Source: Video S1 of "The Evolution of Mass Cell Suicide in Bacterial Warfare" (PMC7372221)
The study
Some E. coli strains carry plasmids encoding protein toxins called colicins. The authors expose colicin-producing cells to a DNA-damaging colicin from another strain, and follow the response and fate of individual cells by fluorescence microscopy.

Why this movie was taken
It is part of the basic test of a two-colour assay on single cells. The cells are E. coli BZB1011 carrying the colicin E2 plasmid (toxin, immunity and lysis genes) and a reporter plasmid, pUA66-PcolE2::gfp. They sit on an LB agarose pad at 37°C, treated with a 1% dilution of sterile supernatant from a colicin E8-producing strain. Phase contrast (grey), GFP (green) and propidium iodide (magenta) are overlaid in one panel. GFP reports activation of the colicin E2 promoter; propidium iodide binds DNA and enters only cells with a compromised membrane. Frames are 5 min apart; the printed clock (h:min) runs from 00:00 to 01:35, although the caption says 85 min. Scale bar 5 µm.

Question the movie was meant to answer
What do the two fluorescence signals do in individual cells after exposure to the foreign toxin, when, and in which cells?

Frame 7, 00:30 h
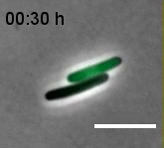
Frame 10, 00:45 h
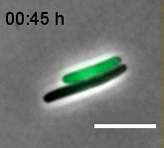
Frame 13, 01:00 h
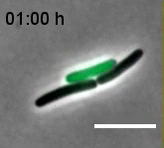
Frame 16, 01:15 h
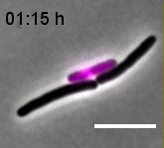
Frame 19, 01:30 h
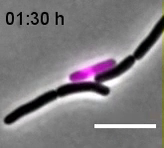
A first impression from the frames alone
Envelope failure looks stepwise: the cell shortens at its GFP peak, then loses GFP, then admits dye. Frames: the induced cell holds near 5.1 µm until 00:50. By 00:55 it is shorter while GFP is at its brightest. By 01:00 it is shorter still and clearly dimmer, and by 01:05 GFP is gone and propidium iodide fills the cell. Established: lysis protein activates an outer-membrane phospholipase, and a turgid wall recoils when pressure drops. Inference: shortening without GFP loss suggests ions and water go first, then proteins, and the barrier collapses last. Colicin release would then be a staged leak lasting about 10 min and not one burst. The background treats membrane failure as one event scored by propidium iodide, so dye entry may mark its end. This is one cell at 5 min sampling.

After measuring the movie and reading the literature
Suicidal bacteria shrink before the death dye shows
In 10 of 11 measurable cells in one movie, plus the cell first noticed, bacteria bursting to release a toxin were already shorter, usually by about a tenth, in the last 5-minute frame before the dye that marks lysis became visible.

Cause first: nothing here tests it. There is no induced lysis-gene or pldA mutant, no imaging faster than 5 min and no turgor or colicin probe.

Producing cells open their own envelope with a lysis protein. The paper scores this by dye entry and calls GFP loss and dye influx simultaneous. The first reader saw one cell shorten, then dim, then take dye.

That description is correct. The induced cell stops elongating near 4.9 µm, loses 10% of its length in one frame (00:55) while its whole-cell GFP does not fall, is 15% short with 35-37% of GFP gone at 01:00, and is GFP-free and dye-positive at 01:05. The red channel, free of GFP, shows the shortening; no PI is displayed at 01:00; the neighbours keep growing.

The shortening recurs. Of 11 isolated cells in Video S3, 10 were shorter in the last dye-free frame, 8 of them by at least 8%, against +5% growth per frame earlier and 1 of 72 earlier steps below -3%. In 6 of 11, one marginal, GFP was retained at a shrunken dye-free frame; in 5 of 11, one with weak signal, GFP was reduced before dye showed.

The staged sequence recurs less well. All three steps fall in separate frames in only 1 of 11 cells plus the main cell. Six of 11 went from full GFP to dye-positive in one interval, as the paper says, and one showed no shortening beforehand. A general 10-min staged leak is therefore not supported, and PI may simply lag behind an open barrier.

Controls lacking the lysis gene mostly kept elongating, but only 8 distinct objects were followed, some briefly or as clusters. One arrested cell shrank slowly by about 15% with GFP kept, so contraction is not strictly specific to lysis.

The source paper contains part of this: Fig 2C has mean GFP peaking at -10 min and lower at -5 min with PI low. I found no cell-length measurement in what I viewed. The kind of event is known: with LL-37, E. coli shrink as the outer membrane fails and again as DNA dye enters within 5 min. Passages from the ColE2 papers I opened report no shortening, though an unread 1984 paper already posed lysis against leakage.

Seen: a repeatable contraction before visible dye. Inferred: turgor loss, ions before protein, the lysis protein as cause. Imaging every few seconds with a lysis-gene mutant would decide.

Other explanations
1. PI detection lag: PI must reach and bind DNA and exceed the display threshold. For: 1 µg/mL PI, 50 ms exposure; PI often still rises after its first positive frame; mean PI is slightly raised before the jump. Against as a full account: shrunken cells still hold their GFP. About 50% for the GFP-before-PI step; it does not by itself explain the shortening. 
2. Focus, drift or segmentation: about 3%. Neighbours grow, phase-only channel, different times in different cells, three thresholds. 
3. Contraction caused by E8 damage and not by lysis: about 15%. The S4 control is weak: 10 traces with two duplicated objects, so 8 distinct, two of them only 4 frames long and some of them clusters. Of 172 steps, 7 fall below -4%: 4 in one tiny noisy object, 2 the same tracking error counted twice, 1 in a small arrested cell that shortened about 15% slowly from its maximum while keeping GFP. That cell counts against strict specificity, though it never took dye and did not shrink abruptly. 
4. GFP dimming by acidification and not leakage: about 10%; untested. A green patch outside cell I at lysis favours release there. 
5. New GFP synthesis, not concentration, behind the brightening: may contribute; near clipping.

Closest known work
Nearest: PMC5509375 (opened). E. coli given LL-37: loss of periplasmic GFP 'almost always coincides with moderate shrinkage of cell length', and DNA stain enters within 5 min with further shrinkage presumably from osmolyte loss. Same: single-cell shrinkage preceding DNA-dye entry. Differs: external peptide, periplasmic GFP. Left as new: the same kind of shrinkage in colicin self-lysis, often with cytoplasmic GFP still retained. 
PMC4353708 (opened): ColE2 single-cell expression; mean YFP drops on lysis; no shortening in the passages retrieved. 
PMC7055308 (opened): ColE2 release timing, PI only as endpoint counts; cites Pugsley and Schwartz 1984, 'Colicin E2 release: lysis, leakage or secretion?', which I could not read. 
PMC8372035 (opened): beta-lactam bulging lysis; the passage retrieved was not relevant. 
PMC5916893 and PMC10865782: abstracts only.

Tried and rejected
Automatic tracking with shape filters gave few usable traces because cells touch and phase contrast fades after lysis; replaced by 11 hand-seeded isolated cells, so selection is not random. Post-dye lengths are not used, since PI changes the mask. Hidden PI lowering the green reading at 01:00 was rejected: red rises 5 to 15 while green falls 226 to 155. The -18% control step was a tracking failure in a touching cluster: start 3.50 µm is the same for both seeds, and the object later grows to 9.95.

